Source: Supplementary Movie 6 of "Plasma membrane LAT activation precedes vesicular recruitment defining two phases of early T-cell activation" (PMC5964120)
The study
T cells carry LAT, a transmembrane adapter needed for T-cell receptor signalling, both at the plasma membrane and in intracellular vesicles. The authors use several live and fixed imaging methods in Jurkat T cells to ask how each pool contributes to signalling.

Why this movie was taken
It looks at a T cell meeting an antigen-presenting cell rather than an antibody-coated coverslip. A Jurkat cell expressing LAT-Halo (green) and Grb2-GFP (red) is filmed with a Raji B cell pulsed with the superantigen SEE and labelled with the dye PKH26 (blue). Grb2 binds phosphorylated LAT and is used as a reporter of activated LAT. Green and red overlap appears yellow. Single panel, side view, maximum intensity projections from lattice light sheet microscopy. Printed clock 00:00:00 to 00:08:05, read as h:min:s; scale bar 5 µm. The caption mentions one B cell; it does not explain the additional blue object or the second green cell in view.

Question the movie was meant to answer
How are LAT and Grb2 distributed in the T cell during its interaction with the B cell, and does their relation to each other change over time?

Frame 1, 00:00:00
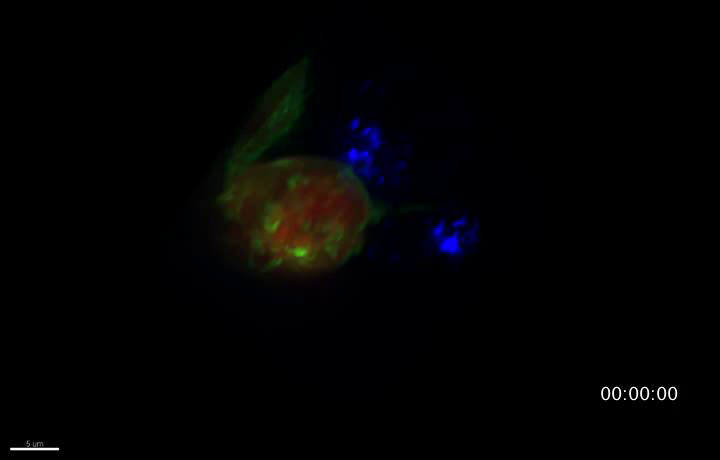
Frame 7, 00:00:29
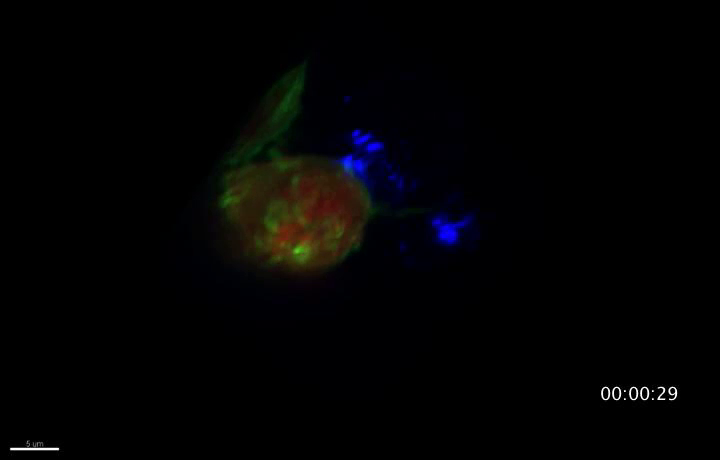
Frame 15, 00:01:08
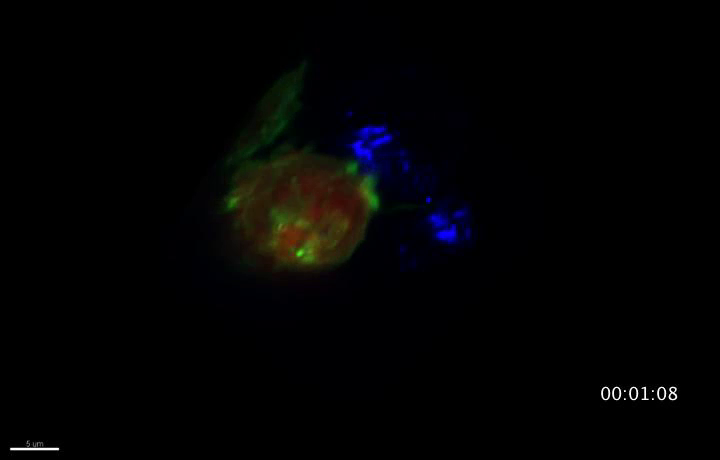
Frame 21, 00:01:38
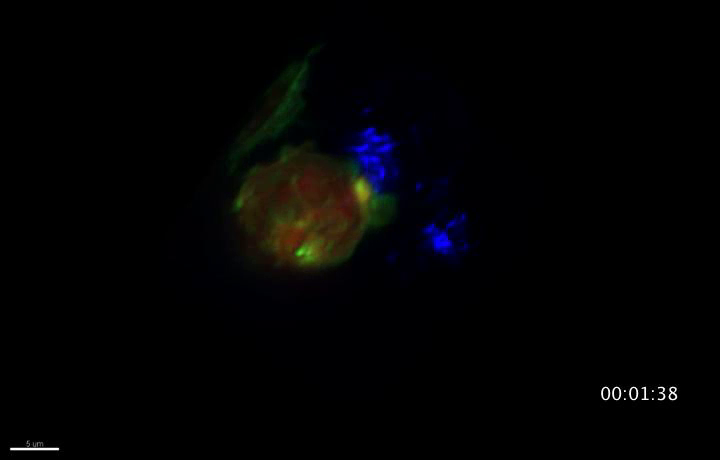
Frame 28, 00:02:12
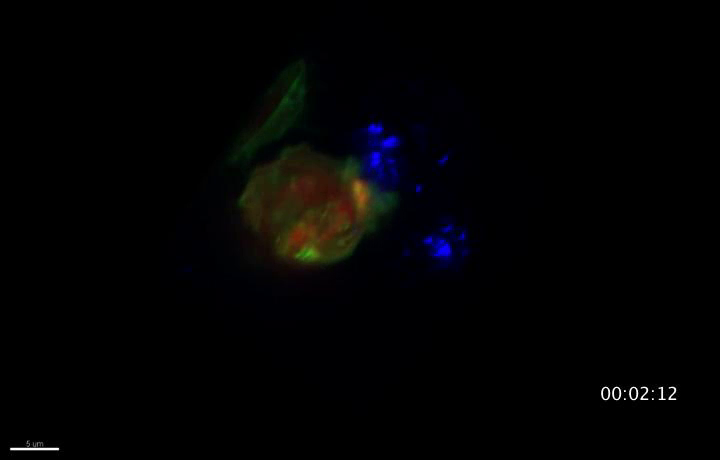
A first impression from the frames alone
LAT gathers at the contact before Grb2, so a LAT-rich, Grb2-poor stage comes before the joint cluster. Seen: LAT patches brighten steeply after about 00:00:53, with only a weak Grb2 rise at 00:01:08. The joint LAT-Grb2 spot stands out only at 00:01:33-00:01:38, and the notes estimate a lag of about 20 s. Established: Grb2 docks on phosphorylated LAT; the studies cited in the notes find the two arriving nearly together in single microclusters. Inference: LAT may be pre-concentrated by membrane folding or trapping before it is phosphorylated, or the earliest Grb2 is lost in the bright cytosolic pool. If real, gathering and activating LAT are separable steps at a cell-cell contact.

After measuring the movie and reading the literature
LAT brightens before Grb2 at one contact
In the one T cell filmed, LAT signal at its first contact with a B cell brightens roughly 5-30 seconds (about 20 by the main measure) before that of its partner Grb2, but a similar order appears once at a membrane tip on the far side of the same cell, so the lag alone does not show a separate LAT-gathering step.

The claim that LAT gathers before it is activated needs three tests that these files do not allow: a neutral membrane marker, unprojected volumes with the cytosol subtracted, and LAT that cannot bind Grb2. Repetition is also missing: this is one contact in one cell, and no other movie of the paper pairs LAT with Grb2.

What is seen is real. At the first contact, LAT reaches half its first rise at about 64 s and Grb2 at about 84 s. Other regional measures give 5 to 29 s, and single pixels about 4 s. The film holds only 61 distinct images, so the lag is two or three images. The order of half-rise is consistent; the order of onset is not. Regional averages start together, and in the lower band Grb2 passes threshold first.

The early LAT band has parts with different fates. The upper part becomes the joint spot. The lower part lies where a thin, Grb2-poor sheet then swells out. A patch against the blue label doubles in LAT with no gain in Grb2. The upper part and the patch fit true pre-gathering as well as membrane shape.

Two comparisons inside the movie argue for caution. In the second accumulation, near 160 s, both proteins rise together, although red is then close to the display ceiling. And at 6:12-6:32 one tip on the far side of the cell, away from the B cell, is LAT-rich and Grb2-poor to a similar degree, with Grb2 following; the fit is weak (r=0.70), and the cell is already activated. One unstimulated cell also shows LAT-bright ruffles.

My best account, at about even odds, is that thin or packed membrane at the first contact brightens a membrane protein before Grb2 is recruited. This cause is untested. A maximum projection does not add layers, which weakens it. Grb2 hidden in its cytosolic pool is the main rival.

The paper cites this movie for colocalization only, and its single-cluster traces on glass put Grb2 slightly ahead of LAT. I did not view the supplementary figure images. The nearest study opened, PMC9718779, finds the two simultaneous within 2 s in single clusters. What remains new is one cell-cell contact in which bulk LAT leads Grb2 by about 20 s, with the reason open.

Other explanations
1) True LAT gathering before phosphorylation (about 20%). For: the upper band brightens in LAT, then Grb2, in place; the patch at the blue label doubles in LAT with Grb2 flat. Against: ratio in the upper band (1.5-2.1) is below that at the off-contact tip; no lag in the second wave; PMC9718779 finds LAT and Grb2 together within 2 s in single clusters. 2) Early Grb2 hidden by the cytosolic pool, fading red, or display black level and scaling (about 25%). For: body red 57-69 beside the contact; box means of both channels start to rise in the same frame, and in the lower band Grb2 passes threshold first. Against: the patch with red of only 17-22 gains none by frame 15. 3) Acquisition artefact: sequential channels, repeated images, PKH26 bleed (about 5%). Against: channels repeat together and most blue spots carry no green. The paper passages read did not give the channel order within a volume.

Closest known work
Nearest: PMC9718779 (opened): LAT and Grb2 in primary mouse T cells on bilayers; delays equal within 2 s, generally no detectable sustained Grb2 before condensation. Same: the same two proteins timed live at first triggering. Differs: single clusters, flat surface, TIRF. What is left as new: one cell-cell contact where the bulk LAT half-rise leads Grb2 by about 20 s. PMC6336795 (passages read): same laboratory; about 27 s TCRzeta to ZAP-70 and ZAP-70 to Grb2; no LAT to Grb2 lag in the passages read. PMC12071625 (passages read): two-colour TIRF of ZAP70, LAT and Grb2; assembly described as highly coordinated and needing LAT phosphorylation; its lag values were not read, so it could already settle the order. PMC7921939 (passages read): LAT at the interface of T cell-B cell couples by 20 s; no Grb2 comparison in passages read. PMC8222282 (search opening only): CD45 excluded from microvillus tips before antigen.

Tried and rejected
Channel-specific frame repeats: rejected. Drift of 1-2 px: too small to explain the lag. Saturation: rejected for the first wave in sampled frames, not for the second. PKH26 bleed into green: rejected, most blue spots carry no green. Moving-window maximum in a check locked onto the upper patch in green and cell-body red, so it was replaced. Positions set on the thin process read zero and were not used. My first draft said a maximum projection stacks membrane; withdrawn, since it takes the brightest voxel.

